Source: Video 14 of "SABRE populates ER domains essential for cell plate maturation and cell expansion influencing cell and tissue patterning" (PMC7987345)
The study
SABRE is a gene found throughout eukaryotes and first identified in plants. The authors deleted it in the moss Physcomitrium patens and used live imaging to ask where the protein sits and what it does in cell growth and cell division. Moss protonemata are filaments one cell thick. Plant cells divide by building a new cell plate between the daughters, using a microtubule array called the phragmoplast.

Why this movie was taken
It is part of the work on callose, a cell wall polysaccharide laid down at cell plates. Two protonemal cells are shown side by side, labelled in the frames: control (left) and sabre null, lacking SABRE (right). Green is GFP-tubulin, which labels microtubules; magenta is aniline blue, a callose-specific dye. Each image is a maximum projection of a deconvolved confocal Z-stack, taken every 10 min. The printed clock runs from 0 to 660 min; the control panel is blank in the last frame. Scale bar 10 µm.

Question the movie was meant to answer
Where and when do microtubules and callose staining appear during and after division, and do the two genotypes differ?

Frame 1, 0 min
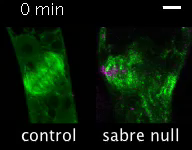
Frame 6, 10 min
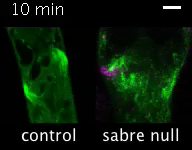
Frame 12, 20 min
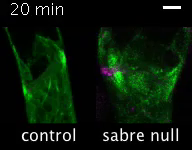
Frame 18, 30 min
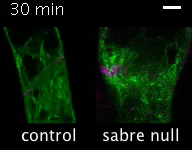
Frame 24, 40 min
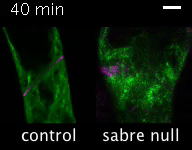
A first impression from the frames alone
The late plug overlaps the wall region that held a callose-free microtubule cluster hours earlier. Seen: at 0-20 min a dense microtubule cluster lies on the opposite wall without detectable callose, then disperses by about 30 min. The late plug forms on the same stretch of wall, overlapping the cluster but centred slightly toward the upper compartment. Inference: that end of the plate may have been reached by the phragmoplast but left without normal callose maturation. The site would then have stayed marked or weak for about 5 h before being reinforced. A cortical array that overlaps by chance is the alternative.

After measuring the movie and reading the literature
Late callose plug misses the new wall's edge
In the one filmed moss cell lacking SABRE, early microtubules mark where the new dividing wall appears to meet the far side of the cell, but the bright callose plug that forms five hours later is centred about 8 µm along the wall from that point, and its partial overlap with the microtubules is no more than chance would give.

The needed test, whether plugs track phragmoplast contact sites across cells, cannot be run: there is one plugged cell (1 of 1). The positional test that can be run goes against site memory.

In this dividing sabre-null moss cell, dense microtubules lie on the right wall at 0-20 min, centroid row 60.6, without detectable callose. The plug appears at 320 min and settles at centroid row 48. The wall does not drift. Their centres are about 8 µm apart, in 8 of 8 measurement settings; a plug placed at random on the wall overlaps the cluster as much in about 35% of positions, and in the narrowest band they do not overlap at all. The cluster also does not vanish for good at 30 min: microtubules return and peak at 110 min.

Averaging frames shows what single frames hide. From 160 to 320 min faint callose sits on the right wall at rows 58-65, above every null box in 3 of 3 windows and in both halves of the frames after removing green bleed. Before 160 min it is not above null in 4 of 4 windows, so an earlier callose line is not claimed. A line of excluded tubulin later ends at rows 60-62, though it is broken in the middle. So the plate seems to meet the wall at the centre of the early cluster. This supports the first reader's idea that the cluster is phragmoplast reaching the wall, and contradicts a site left bare until the plug.

The plug starts elsewhere: first at row 52, then rows 46-48, on the upper compartment's side wall, while the landing-site signal stays flat. In Video 13, maturing callose ends coincide with plate ends at 4 of 4 ends, within about 0.4 µm, in one control and one sabre-null plate. The plug is thus unlike normal edge maturation. A wound-like deposit beside the plate is my preferred reading (inferred, 55%); dye entering through a breach, or a weakened neighbourhood, is not excluded. Strict same-point reinforcement is about 15%.

The paper already describes this cell: callose near stalled microtubules disappears and reaccumulates on the other side. Fig. 8G prints it, and 53% of 15 brown-material cells had large chunks. Katanin mutants and maize TANGLED1 are the nearest other cases opened. What is left is an unpublished offset in one cell, from a maximum projection and compressed video without a membrane marker. It refines a published example.

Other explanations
A. First reader: the phragmoplast-contacted site stayed marked or weak and was reinforced there. For: same wall, near the plate edge. Against: stable 8 µm centroid offset in 8 of 8 settings, overlap at chance, onset off the landing point, faint callose already there 2.5 h earlier. About 15% for the same point; a weakened neighbourhood cannot be excluded.
B. Cluster is ordinary cortical microtubules. Against: centred where two cues place the plate end, with a bipolar array at left. About 15%.
C. Plug follows the shifted cortical microtubules of 120-150 min (rows 33-50, 10 of 15 plug rows). Chance 0.19, and the left wall brightens too. About 10%.
D. Drift, focus or display artefact. Drift under 0.5 px; the plug is printed in Fig. 8G. Under 3%. A tilted plate rim in projection could still move the apparent landing row, but an 8 µm shift at the cell silhouette is unlikely (inference).
E. Dye access to callose through a breach rather than new callose. Not separable; the paper raises dye access for plate staining. About 20%, compatible with part 2.

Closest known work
PMC7987345 (opened): nearest; same cell and plug, stalled microtubules and relocation of callose. Left as new: only the 8 µm offset and faint landing-site callose in this one cell. PMC7866812 (opened): Arabidopsis katanin fra2; persistent phragmoplast microtubules, plates joined to one wall and not the other, low callose; fixed tissue, no late plug. PMC11234383 (opened): maize TANGLED1 recruited by the phragmoplast to aberrant fusion sites; a precedent for contact-dependent marking, without callose or a 5 h delay in the passages read. PMC6249969, PMC10355833, PMC4171706, PMC12619088: search abstracts only, related topics.

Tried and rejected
Site memory by positional overlap: came out at chance (0.34-0.38) and band-dependent, 0 rows in the narrowest band. Callose at the landing site before 160 min: not above null in 0-20, 30-60, 70-100 or 110-150 min, so withdrawn. Green bleed-through as the source at 160-320 min: rejected. Drift as the cause of the offset: rejected. Main-movie control: edges and callose ends within about 4 rows at left and 8 at right at the extremes, and peak picking failed after 30 min, so only weak support. Repeat in another plugged cell and any wound or membrane test: cannot be run with the published movies opened. First script failed on an import and was rerun.

